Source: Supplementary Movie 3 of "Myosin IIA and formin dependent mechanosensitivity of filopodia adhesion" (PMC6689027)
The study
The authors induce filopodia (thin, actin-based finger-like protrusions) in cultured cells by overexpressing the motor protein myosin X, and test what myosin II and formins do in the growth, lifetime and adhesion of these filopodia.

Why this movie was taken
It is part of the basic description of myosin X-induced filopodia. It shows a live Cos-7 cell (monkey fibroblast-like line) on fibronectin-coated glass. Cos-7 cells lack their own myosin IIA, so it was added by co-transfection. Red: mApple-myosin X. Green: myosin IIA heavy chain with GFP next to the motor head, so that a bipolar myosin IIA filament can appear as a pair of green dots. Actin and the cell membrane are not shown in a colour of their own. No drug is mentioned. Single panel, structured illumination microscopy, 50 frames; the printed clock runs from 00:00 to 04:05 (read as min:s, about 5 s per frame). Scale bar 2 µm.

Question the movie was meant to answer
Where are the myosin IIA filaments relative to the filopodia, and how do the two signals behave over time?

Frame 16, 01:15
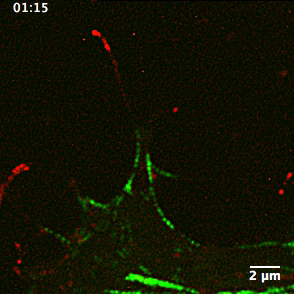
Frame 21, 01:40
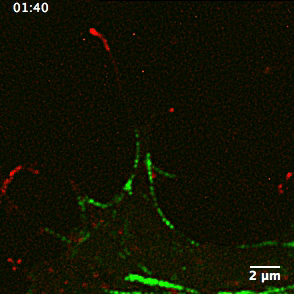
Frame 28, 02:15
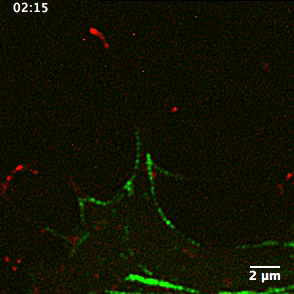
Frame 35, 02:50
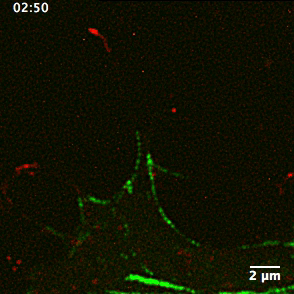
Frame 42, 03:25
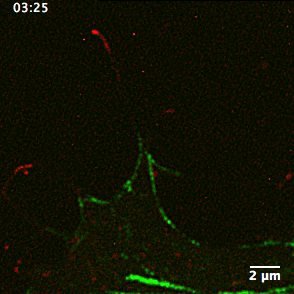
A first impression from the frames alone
The myosin IIA row at a filopodial root gains a discrete unit outward, then slips back. Frames: two myosin IIA spots about 0.3 µm apart appear beyond the end of the row by about 01:15, carrying it roughly 0.7 µm toward the filopodium. They stay as part of the row and draw back about 0.2-0.3 µm by 03:25. An isolated spot at 00:15-00:20 failed to last. Established: head groups of a bipolar filament lie about 0.3 µm apart. Inference: filaments may test the root and be kept only when they engage suitable actin, so the contractile zone would grow by single filaments. Alternatives are recruitment along the bundle or a filament coming into focus.

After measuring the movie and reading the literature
A motor filament appears outside its row, then rejoins
At the base of one thin cell protrusion, a pair of spots that looks like a single two-headed myosin IIA filament appears beyond its neighbours, moves slightly outward for about 10 seconds and then drifts back to join the row; this full sequence was seen once, and how it happens is untested.

Seen once, in one root of one cell: two green spots appear outside the end of a myosin IIA row, move slightly further out, then return. Decisive tests of why (z-series, actin in this cell, head-and-tail labels, motor inhibition over many roots) cannot be run on these files.

Until 01:10 the row ended at one place. By 01:15 green beyond it had risen from about 700 to 1867 units, while a box beside it stayed near 850-930. Fits put the spots about 340 nm apart (301-396), near the 300 nm the paper gives for one bipolar filament. The pair moved 0.15 µm outward in 10 s, on three frames, to about 0.98 µm beyond the old end. It then came back 0.26 µm in about 50 s and slowed. The gap to the row went from 692 to about 365 nm while the outermost row spot held still, so the pair slipped back, not the row.

A single filament drawn in along the bundle is my best reading, about 60%. Three measurements weaken it. The haze beside the pair faded by more than half within 40 s, the pair dimmed 32% by frame 22 against about 8% bleaching, and a neighbouring short filopodium swung outward at nearly the same time, although a second swing had no match. A filament coming into focus as the cone flattened therefore remains a serious rival.

The full sequence did not repeat: it was seen in 1 of 8 wild-type-IIA ends or regions. In Movie 6, one region gained a pair that only drifted inward and brightened slowly as actin label also rose there; one filopodium showed weak spots whose front ran about 1 µm outward in 10 s without returning; two regions showed only inward drift. Movie 8 showed nothing clear. Two roots with motor-weak N93K showed no lasting step, too few to say the motor matters.

The first reader's selection idea, that filaments are kept only when they engage, rests on one kept pair and one single-frame spot, and is not supported.

The paper shows doublets and a chain of them entering a Cos-7 filopodium, and counts three part-time filopodia in 102, but I found no tracking of such moves. Its Supplementary Information PDF was not opened. The nearest work I opened reports myosin II spreading from filopodial bases toward tips in B16F1 cells; sliding along arcs and assembly at filopodial roots are also known. What is left as new is one doublet-level excursion and return, worth repeating with actin and faster frames.

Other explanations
Filament already there, coming into focus as the dim cone above the root flattens or narrows: about 25-30%. For: red-and-green haze lies there from frame 1 and fades after the pair appears; in Movie 6 region D the pair brightens gradually, 578 to about 1700 over frames 61-97, as the blue label also rises there. Against: haze unchanged at frames 15-17, field sharpness steady, pair then moves in-plane.
Bundle or protrusion moving as a whole: about 10%. For: the neighbouring short filopodium tip swings outward (x 170 to 176, frames 11-14) and is back at 171 by frame 19, near the pair's excursion. Against: its second swing (frames 25-27) has no match; long tip steady to 1-2 px over frames 12-24; old row end still.
Two filaments half overlapping or stacked: cannot be excluded, about 15% (overlaps the others). Later row spacings are nearly equal (0.34 and 0.37 µm), so spacing alone does not identify partners.
Noise, drift or bleaching: under 2% for the appearance.

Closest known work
Nearest: PMC2910478 (opened). In B16F1 cells myosin II joins the base of lateral filopodia and 'spread toward the tips' before these become actin arcs. Same: outward spread from a filopodial base. Different: population signal at about 0.5-min steps; no single doublet, no return. Left as new: one doublet-level arrival, outward step and return, n = 1.
PMC9561149 (opened): NM-IIA filaments slide abnormally along arcs in caldesmon-knockout cells. Same: filament motion along bundles. Different: arcs, knockout.
PMC3396643 (opened): NMII filaments form preferentially with filopodial bundles and roots after blebbistatin washout. Same: site. Different: fixed-cell electron microscopy, no motion of single filaments.
PMC8960877 (opened): twisting and traction of filopodial actin; a different event.
PMC7365473 (opening only): splitting, concatenation and stacking of minifilaments.

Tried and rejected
Stage drift: y shifts within 0.2 px; x offset grows to -1.4 px, slow and unlike the event. Whole-field focus change: sharpness flat at frames 14-17; local z change not excluded. Redistribution from haze: no fall in the right box at frames 15-17, but it does fall by frames 19-24, so only an immediate transfer is argued against. Bleed-through: no red track along the main row; no matching red or blue track for Movie 6 filopodium 1. Those Movie 6 spots are weak (peaks 18-24, 99th-percentile background 17.9, same place earlier at most 12.4) and were not fitted as doublets. Link with tips: long tip steady, short tip inconsistent; Movie 6 red tip jumps near frames 44 and 70, not 59-65. Threshold tracker: unreliable after about frame 36 and confused by another signal at the N93K right root, so that movie is weak evidence. Right branch and left spike in the main movie: fading and irregular changes, not counted as repeats.

